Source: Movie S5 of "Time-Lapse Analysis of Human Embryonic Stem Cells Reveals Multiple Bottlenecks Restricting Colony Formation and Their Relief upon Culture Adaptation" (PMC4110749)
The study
The authors film human embryonic stem cells after they are harvested and replated, track individual cells and their progeny by eye and software, and reconstruct lineage trees. They compare karyotypically normal sublines with karyotypically abnormal, culture-adapted ones, under several plating conditions.

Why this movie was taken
Most of the filming used cells plated singly, but these cells are routinely passaged as clumps. This is a representative example of normal H7.s14 cells (a karyotypically normal subline of the H7 line) dissociated with a nonenzymatic solution and plated as a small clump of three cells. Single panel, greyscale transmitted light, with no fluorescent marker. One frame every 10 min for 72 h from plating; the clock in the frame gives hours and minutes. No scale bar is visible. The cells of the clump are not labelled in the first or last frame, so which cells belong to it is unsure.

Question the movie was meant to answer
What happens to the cells of a small clump, and to any progeny, over the 72 h after plating?

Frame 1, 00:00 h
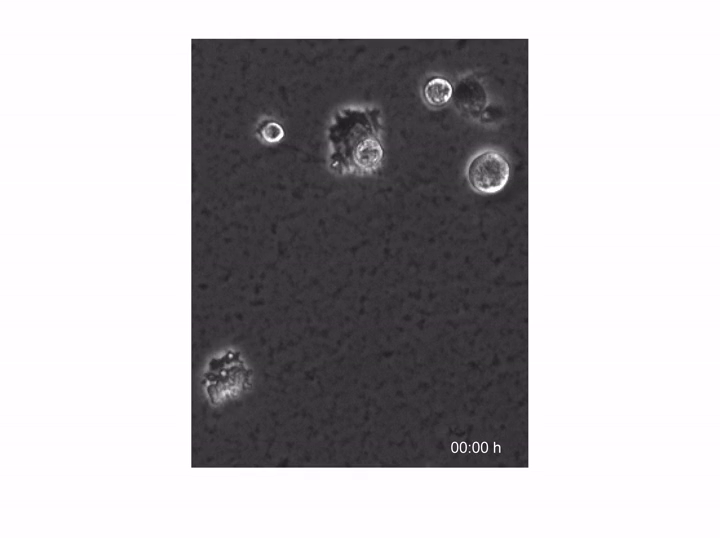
Human embryonic stem cells live as an epithelium: E-cadherin junctions hold neighbours together, integrins grip the matrix, and contact helps sustain survival and self-renewal. Nonenzymatic solutions typically chelate calcium, loosening cadherin bonds without digesting surface proteins. In other work, isolating these cells overactivates ROCK and actomyosin, driving blebbing and often apoptosis, so a clump that keeps some junctions might fare better. This movie tests that for three karyotypically normal cells: survivors must attach, spread, re-enter or complete the cell cycle, and keep their daughters alive over 72 h.

At plating, the cells differ in how far they have attached. Several are round and refractile with bright rims, as expected when cortical tension dominates and integrins have not yet drawn out lamellipodia. They vary in size; the largest could be a cell late in its cycle or two cells superimposed, while the smallest may be shrunken or a fragment. The ragged, darker central body has a scalloped skirt and a round cell sitting on it, so it is probably flattened cells already gripping the matrix; it is the likeliest candidate for the clump, though its members cannot be counted in one frame. The ragged body at lower left could likewise be attaching, or could be damaged cells. The speckled, otherwise empty substrate is probably matrix coating, leaving ample room to spread.

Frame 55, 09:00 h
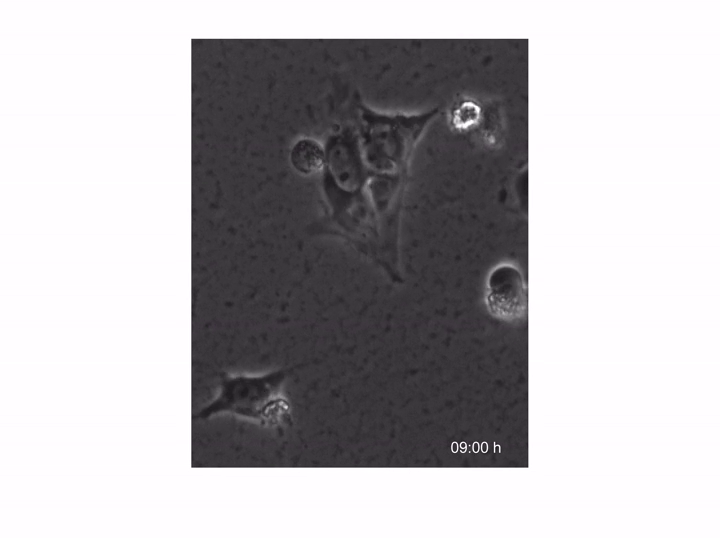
The probable clump attaches, rebuilds an epithelium and completes its first division. The central group, with the round cell on top, sends out broad protrusions and lengthens severalfold by about 4.5 h, probably through Rac/Arp2/3-driven actin growth anchored by integrins. The round cell elongates at 01:10 and by 01:20 is two abutting smaller spheres, which flatten one after the other by 01:50. That is very probably mitosis, so this cell was close to dividing when plated, and the clump gains a cell. Spreading then slows while the cells thin, exposing nuclei with nucleoli and, by 7.5 h, bright borders between what look like four cells, consistent with renewed cadherin junctions. The concave free edges suggest actomyosin tension between anchored corners. The lower-left body also spreads and shows itself to be a living cell with debris attached.

Cells outside the clump fare worse. One shrinks into a ragged, bright body and the large one blebs at 6 h, both suggesting apoptosis. The small one briefly elongates, then rounds and dims, perhaps dying, and now touches the clump.

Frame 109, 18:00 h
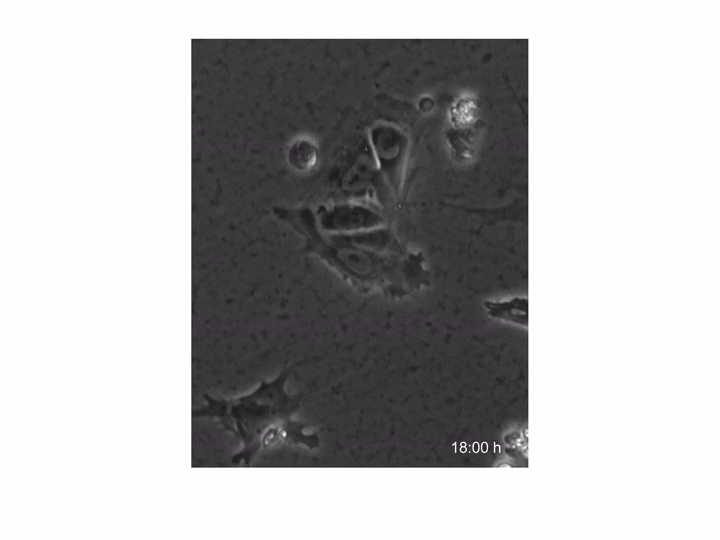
A clump cell divides, and the patch then moves on as a cohesive epithelium. At 09:00 the left-hand cell still has a clear nucleus and nucleolus; by 09:10 these fade as it pulls in its protrusions, and from 09:20 it is a compact, bright-rimmed cell. It splits into two rounded daughters at 10:00, and both flatten by about 10:40. Mitotic rounding therefore accounts for much of the early contraction; the long tail is gone by 10:50, probably as actomyosin overcame trailing adhesions. From 13:30 the lower cell leads with changing protrusions that broaden into a ruffled lamella. Its followers stretch and rearrange along bright borders, suggesting cadherin junctions that hold while transmitting tension.

Five nuclei are distinct by 12:20, matching four cells plus one division. The daughters slide among their neighbours as they respread, so I cannot say firmly which cells are the sisters.

A vesicle-rich single cell crawls close at 13:30 h, then departs without joining, so proximity alone did not secure incorporation. The small round cell remains unspread and separates from the clump, whereas the blebbing cell is gone by 10:30 h, perhaps detached. The lower-left cell remodels its protrusions but stays put.

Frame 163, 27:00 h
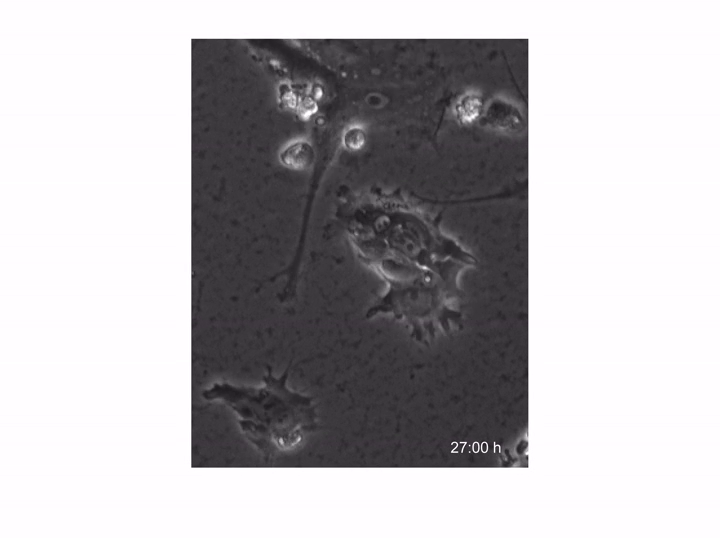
Two divisions occur, one outside the clump and one within it, while the clump turns and crawls as a unit. The lower-left cell withdraws all its arms at 20:00, is a smooth bright sphere by 20:10, splits into two at 20:40 and has respread by about 21:30 as a touching sister pair. A cell outside the clump can thus survive and divide too.

In the clump, the loosely joined upper pair draws down against the lower trio by 21:00, and by 22:30 a bright seam unites them, probably as actomyosin shortened the patch while cadherin junctions held. An upper cell then rounds from 24:30, is a large bright oval at 24:40-24:50 and becomes two separate spheres at 25:00, which flatten by about 25:30. The count should therefore rise from five to six. Its rounding coincides with loss of the finger-like upper protrusions, and by 27:00 a spiky lamella drives from the opposite edge.

A huge, very thin cell also spreads beside the colony from about 23:30, trailing a long process. Contact-induced repulsion could contribute to the reversal, but mitotic retraction of the upper side and lower protrusion already under way could explain it. The newcomer may be a differentiated or fibroblast-like cell. The small round cell shifts with it, suggesting passive transport.

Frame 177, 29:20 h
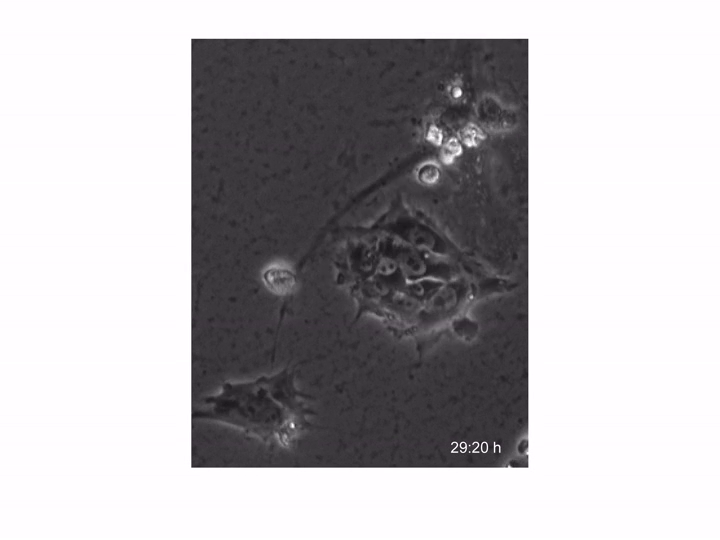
The colony stops travelling and flattens into a broad epithelial island. Its spiky lower lamella is drawn in as spreading resumes on several sides, so by 28:10 the cells lie thin enough to show separate nuclei with nucleoli. Bright seams then sharpen between them, especially from 29:00, as expected if cadherin-linked actomyosin tightens the borders while integrins hold the rim. I now count at least six nuclei, as expected from five cells plus the division at 25:00, so both daughters have probably survived and rejoined the epithelium. No further cell rounds up here.

The thin cell's process reaches the lower-left sister pair at about 27:50, then bends and thins as its body withdraws toward the opposite side, sweeping the bright, probably dead cells into one cluster. The small unspread cell shifts with them, supporting passive transport. Another round cell moves the opposite way alongside the process, perhaps attached to it. The colony extends new points toward the withdrawing cell, weakening my sustained-repulsion idea.

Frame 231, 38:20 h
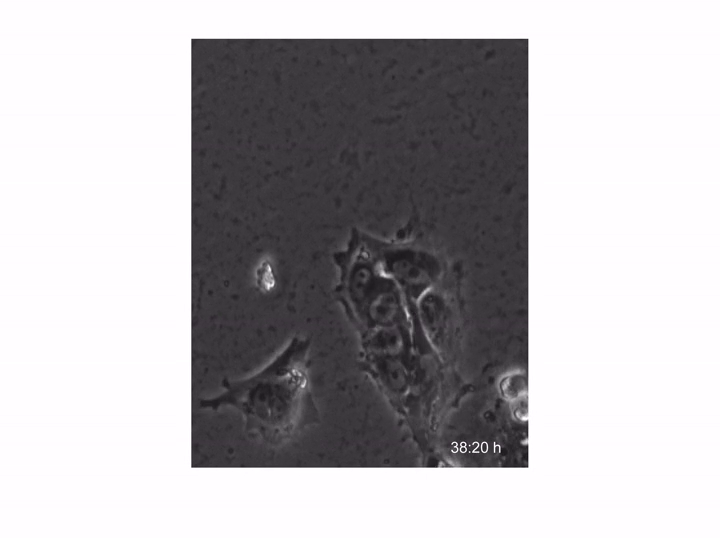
The colony gives up its broad island shape and becomes an elongated, still cohesive patch, and probably sheds one cell. By 30:50 it contracts sideways and extends a lower tail, probably as actomyosin shortens its flanks while protrusion continues at the ends. A second arm at the opposite end, prominent at 33:50, retracts by 35:20, so the lower end dominates and reaches the field edge. Cells then flatten, exposing six or seven nuclei between sharp seams by 38:20.

A bright, rough body appears on the colony within one 10-min interval at 33:50. It becomes two-lobed by 34:20-34:50, rounds again by 35:20, slides off the right flank at about 36:10 as a single smooth sphere and drifts away without spreading. Because it arises in place, while the thin cell's visible cargo lies to one side, it is probably a colony cell that rounded and was extruded. A mitosis that failed to separate its daughters, or simply a dying cell, could look like this; a dead cell dropped there is less likely.

The isolated round cell stays behind when the process withdraws, so any attachment was temporary, then shrivels, probably dying. The lower-left pair survives, broadening its lamella.

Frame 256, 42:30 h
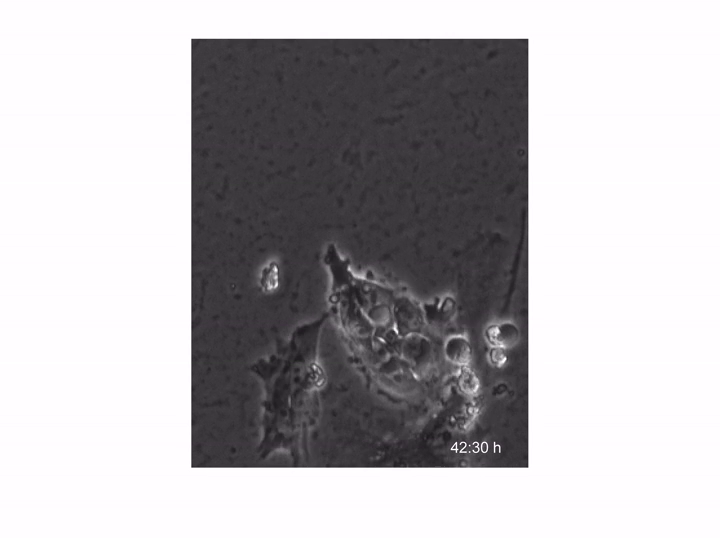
The colony contracts from an elongated patch into a tight oval, and its cells then begin to bulge. Its lower tail is drawn in by 39:40, probably by actomyosin shortening after rear adhesions release. Flat cells still show six or seven nuclei between sharp seams at 40:20. From 41:10 smooth round domes appear beside the central seam, and by 42:30 they crowd the colony while the continuous seams break up. This is probably apical bulging or blebbing under raised tension, though fluid-filled vacuoles or small lumens could look similar. Several arise within about an hour, so mitosis alone seems unlikely, but one rounding cell could be hidden among them; I see no clear daughter pair.

The thin cell returns with its round cargo, and its granular body nears the colony's lower flank by 42:30. Contact could provoke the contraction, but compaction began earlier. The lower-left sister pair, whose two nuclei are visible at 39:20-40:20, withdraws its outer arm, elongates and reaches the colony's edge; whether it forms a junction is not yet clear.

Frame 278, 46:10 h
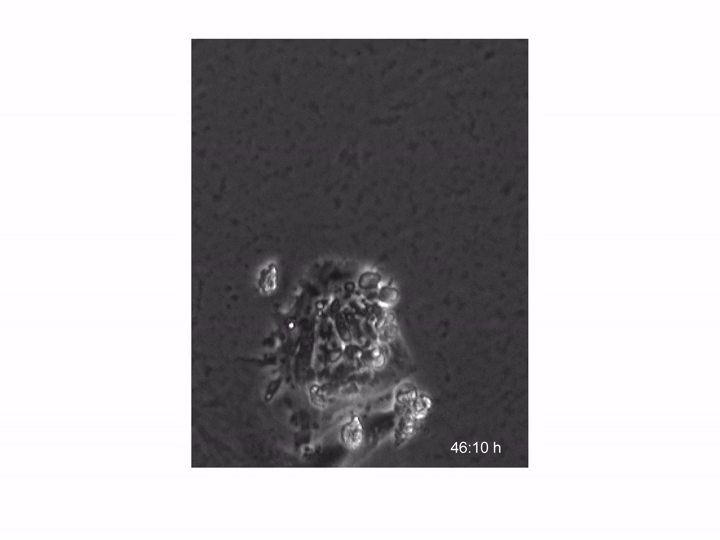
The colony gains neighbours: the lower-left sister pair zips onto its flank and the two groups merge into one epithelial patch. Contact widens from 43:10, and by 44:20 a long, straight, bright seam runs between them. It persists to 46:00, supporting a new cadherin junction held taut by actomyosin. From here, colony size reflects recruitment of two cells as well as division.

The domes were largely reversible: angular borders return by 43:40, favouring transient bulging over widespread death. A smooth round profile at the lower right by 45:30 could be a mitotic cell or another bulge; I cannot resolve daughters.

The colony extends points toward the thin cell, then quickly contracts between 45:30 and 46:10, losing them and becoming crowded and granular. Meanwhile the thin cell withdraws its process and gathers beneath the colony, so contact or pulling may contribute. Two smooth round bodies now at the colony's upper right could be surface bulges or a rounding cell; the thin cell's cargo lies beneath the colony, so deposition is unlikely.

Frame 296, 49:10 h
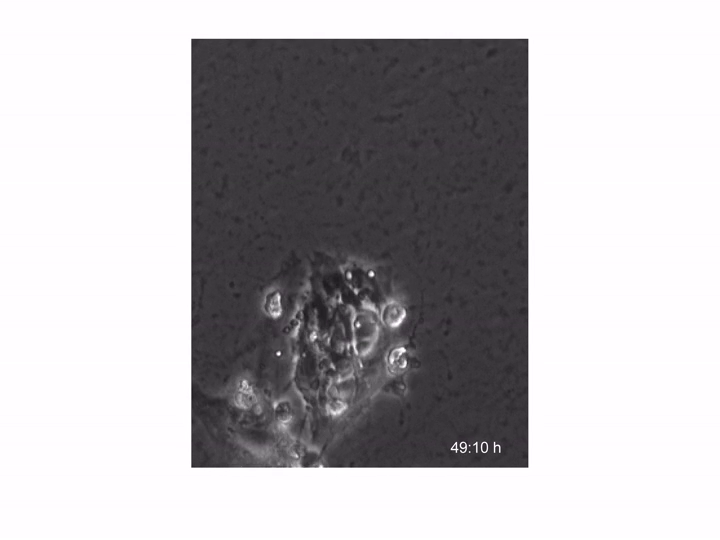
The colony re-forms its epithelium after losing three cells from its right flank. Within 20 min of the flank's collapse, three separate bright spheres stand along it by 46:30: one where the two smooth bodies had been, one from a granular patch below them, and one at the lower-right profile. They round in three places almost together, so detachment under tension is likelier than a division of one mother. None respreads in over 2.5 h. The upper stays smooth and round. The middle shrinks and turns ragged by 48:40, suggesting apoptosis. The lower buds a round lobe at 48:00 and is a ragged bright mass from 48:20, also favouring death. Extrusion therefore seems likelier than successful proliferation here.

The opposite flank pulls into a straight, bright edge at 46:40, then shortens and bows, as a contractile actomyosin margin would. Sharp seams return by 47:40–48:40, but by 49:10 a large oval bulge appears beside one.

The thin cell carries its dead cargo beneath the colony to the lower left, then spreads up that flank as the taut edge disappears. The isolated shrunken body also shifts toward the colony, probably passively.

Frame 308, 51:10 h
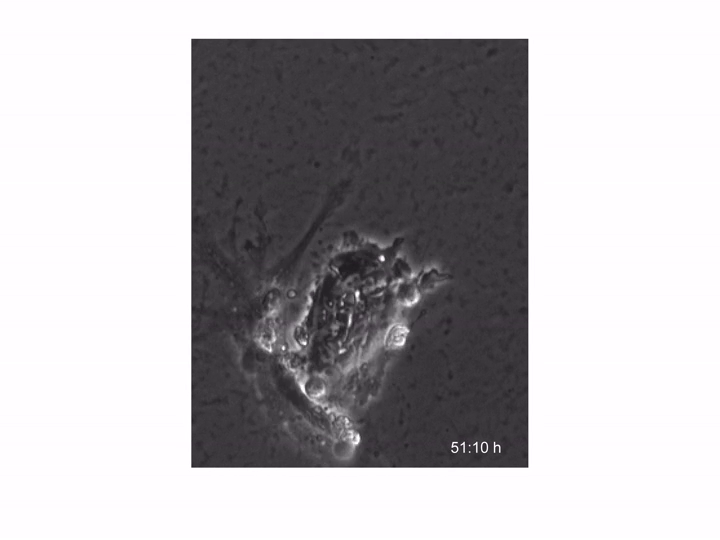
The colony contracts again, pulling its flat cells into a dense, bumpy oval and losing most of its clear seams, as expected if actomyosin piles the cells up faster than the rim can spread. The large oval bulge collapses by 49:30, so it was another transient dome. A side protrusion reaches out at 49:30 but retracts by 49:50. From about 50:10 short knobs ring the upper rim, probably blebs or stubby protrusions, and by 51:10 a longer branched one extends from the upper right: the cells are tense but still motile.

The thin cell now wraps the colony's left and lower flanks. Its body thickens into a band there while it sends a long process upward from 50:30, carrying dead cells against the colony. Its proximity could be stimulating or mechanically aiding compaction.

The two right-flank round cells still have not spread. The ragged lower cell changes instead: between 50:00 and 50:40 it becomes a smooth, dimmer sphere beside the thin cell's band. Coming from a body that had already fragmented, this probably marks swelling after its membrane failed rather than mitotic rounding.

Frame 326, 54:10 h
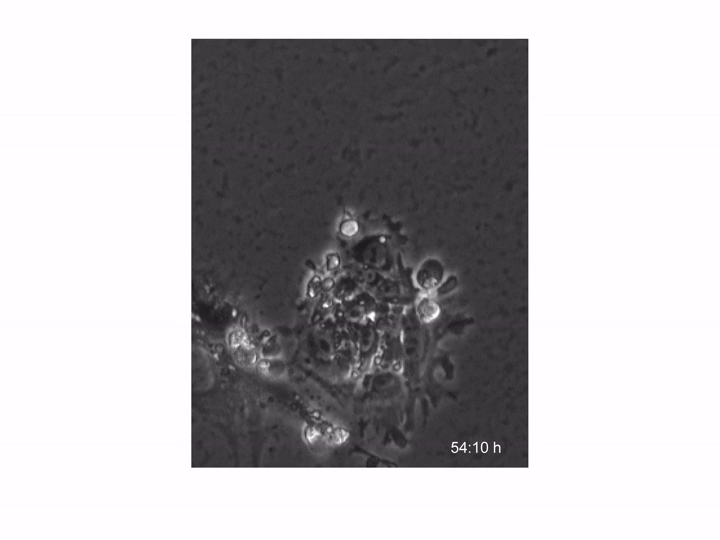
The colony reverses its contraction and respreads, with new adhesion at the rim again outpacing actomyosin shortening. From 51:40 it pushes a thin lamella from its right and lower flanks. By 52:40 this ends in splayed, foot-like tips, with concave edges between them as expected of tension held by integrin anchors. As the cells thin, nuclei and bright seams reappear, clearest at 53:40, so cadherin junctions probably survived the squeeze. By 54:10 the seams are beaded with small round bodies, either blebs or fragments of dying cells.

The thin cell draws in its upper process and slides to the lower left with its dead cargo. Spreading began while it still hugged the colony, so its departure cannot be the sole trigger. The sphere at the colony's lower-left edge shifts toward that cargo and is lost among it, as expected of a dying cell.

The upper right-flank cell swells outward by 52:40 and later abuts its ragged neighbour; neither spreads fully. Small round bodies gather along the upper-left rim. A flat lobe of the upper rim, still dark at 53:40, rounds up and is a bright sphere by 54:10; it is smaller than the mitotic cells seen earlier and is probably a bleb or pinched-off fragment.

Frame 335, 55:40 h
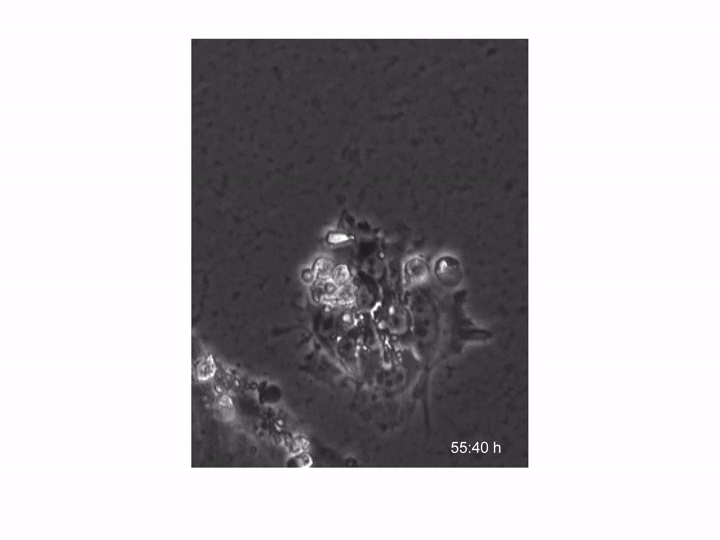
The colony splits into two behaviours: most cells keep spreading as an epithelium, while part of its upper-left side is probably dying. There the scattered round bodies are joined by a bright rounded profile at 54:20, and by 54:40 they are packed into a lobed cluster that persists to 55:40. Such sustained, crowded blebbing suggests one or more cells in apoptosis, unlike the earlier domes, which reversed. Debris gathered by neighbours could contribute.

Below it, the surviving cells flatten and sharpen their seams by 55:00–55:20, so their cadherin junctions hold beside the blebbing cells. By 55:40 the central seam buckles into a zigzag, probably from shifting tension, while the right rim draws out a pointed protrusion.

The bright sphere at the top shrinks into a dense teardrop, as a pinched-off fragment would. The two right-flank cells swing side by side and separate, still unspread. The thin cell continues withdrawing with its cargo, leaving a widening gap. I see no convincing division.

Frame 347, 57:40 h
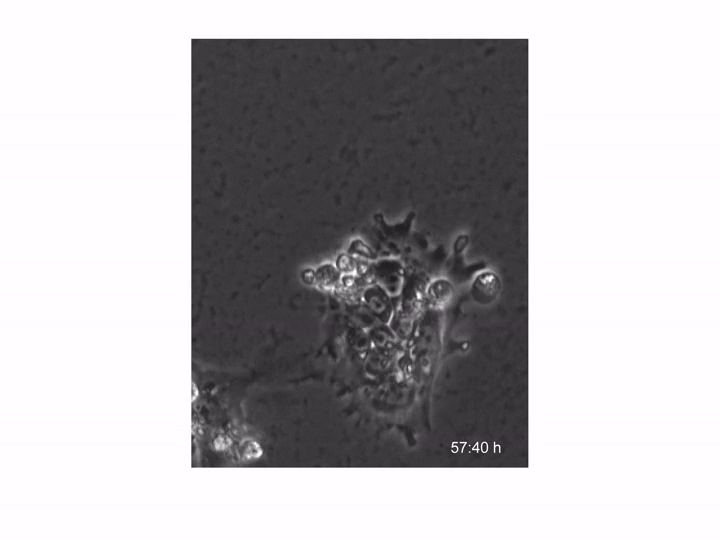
The colony appears to be clearing its dying material to the edge while the surviving cells rebuild their epithelium. The lobed cluster spreads into a granular mass by 56:20–56:40, then resolves by 57:20 into separate spheres that taper outward from the upper-left rim. That suits apoptotic fragments being squeezed out by neighbours' actomyosin, although passive displacement by spreading cells is possible. The dense teardrop is drawn out along this edge and stays there as a distinct elongated body above the spheres.

The living cells push short, branched protrusions around most of the rim. Those on the right turn over within about 20 min, while an upper lamella persists from 56:40 and ends in forked tips, so leading-edge actin stays active. The zigzag seam is replaced by shifting bright junctions, and by 57:40 several nuclei and polygonal borders are clear again.

The outer right-flank sphere moves away; its partner stays against the colony, and neither spreads. The thin cell's body retreats further, but a faint process bridges the gap by 57:40. I see no mitosis.

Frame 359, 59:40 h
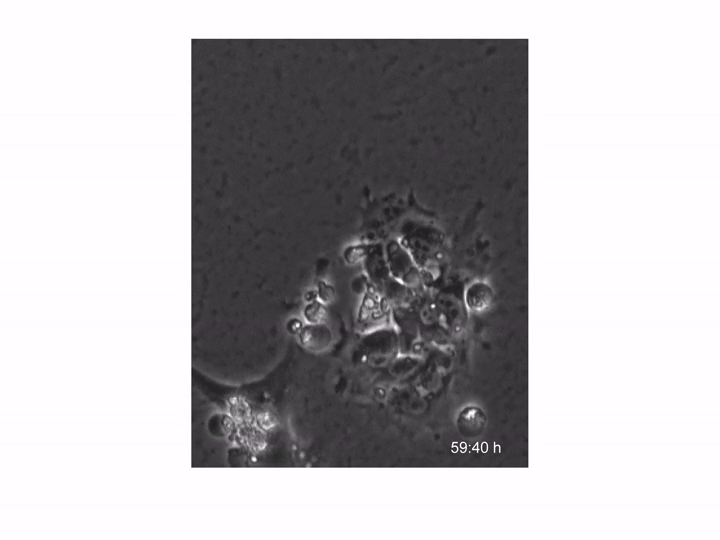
The colony sheds much of its dying material, and the returning thin cell probably helps pull it away. The thin cell's faint process broadens into a sheet that reaches the spheres by about 58:40, as its cargo-laden body moves back in. Between 59:00 and 59:20 most of the spheres come off the upper-left flank, and the sheet's taut concave edge now runs toward them. Extrusion alone, as I suggested, therefore looks incomplete; traction from this cell, which already carries dead cells, may finish the job. One sphere swells and turns pale by 59:00, suggesting membrane failure after apoptosis.

The survivors stay joined: the colony rounds up, its branched protrusions shorten, and bright seams outline polygonal cells by 59:40. A triangular area still packed with small round bodies may be retained debris or another failing cell.

The right-flank spheres swing past each other, and one slides well down the flank, moving like loosely attached bodies. I see no mitosis.

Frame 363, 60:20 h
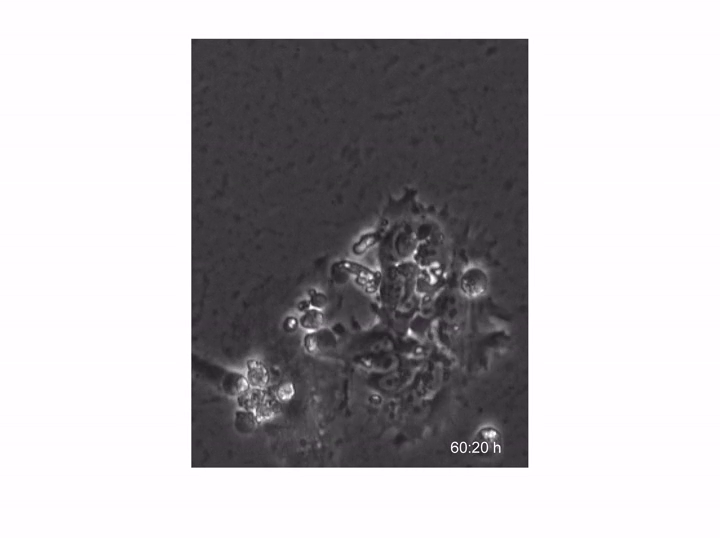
The colony opens along its left flank and expels more dying material, while its living cells stay joined around a narrowing waist. The triangular pocket of small bodies moves as a unit: from 60:00 it swings outward and by 60:20 is drawn into a narrow strand, still tethered to the colony at its inner end. This favours a failing cell or its fragments, pushed out by neighbours' actomyosin or pulled by the thin cell, whose concave edge disappears as its sheet spreads toward this flank. The bright border beneath the pocket widens by 60:00, then vanishes as a flat gap opens, suggesting that a junction gave way; thin cytoplasm may cover part of the gap.

The upper survivors lengthen side by side while the lower cells flatten, and a narrow bridge still links them. One upper cell is an oval crossed by a band at 60:00-60:10 and looks like two rounded profiles at 60:20. It could be dividing, but its neighbours crowd it too closely to be sure. Fresh bright blebs beside the upper seam could be transient or another death. On the right, the colony appears to extend a splayed lamella as the lower sphere drifts away.

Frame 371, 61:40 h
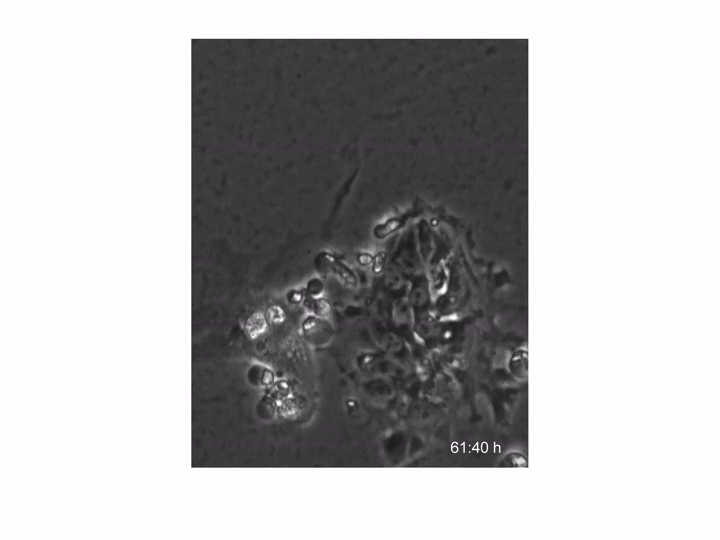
The colony repairs its opened flank and spreads again as one epithelium, so the junction failure I suggested at 60:20 did not lead to separation. Short protrusions push into the left gap by 61:00, and the narrow waist widens as cells flatten, exposing many nucleoli-bearing nuclei in the lower half. By 61:30 the upper column has become a fan of elongated cells divided by long, converging bright seams, probably cadherin junctions aligned by actomyosin tension as the rim spreads.

The tethered strand is pulled taut by 61:10, then separates and shortens by 61:30, leaving a few spheres at the colony edge. Traction from the thin cell is likely: meanwhile it extends forked processes upward, then a long, spindle-tipped one, while its dead cargo splits into two groups.

On the right, the unspread sphere drifts to the field edge, probably passively. Nuclei look more numerous, but thinning may simply reveal them; I see no mitosis.

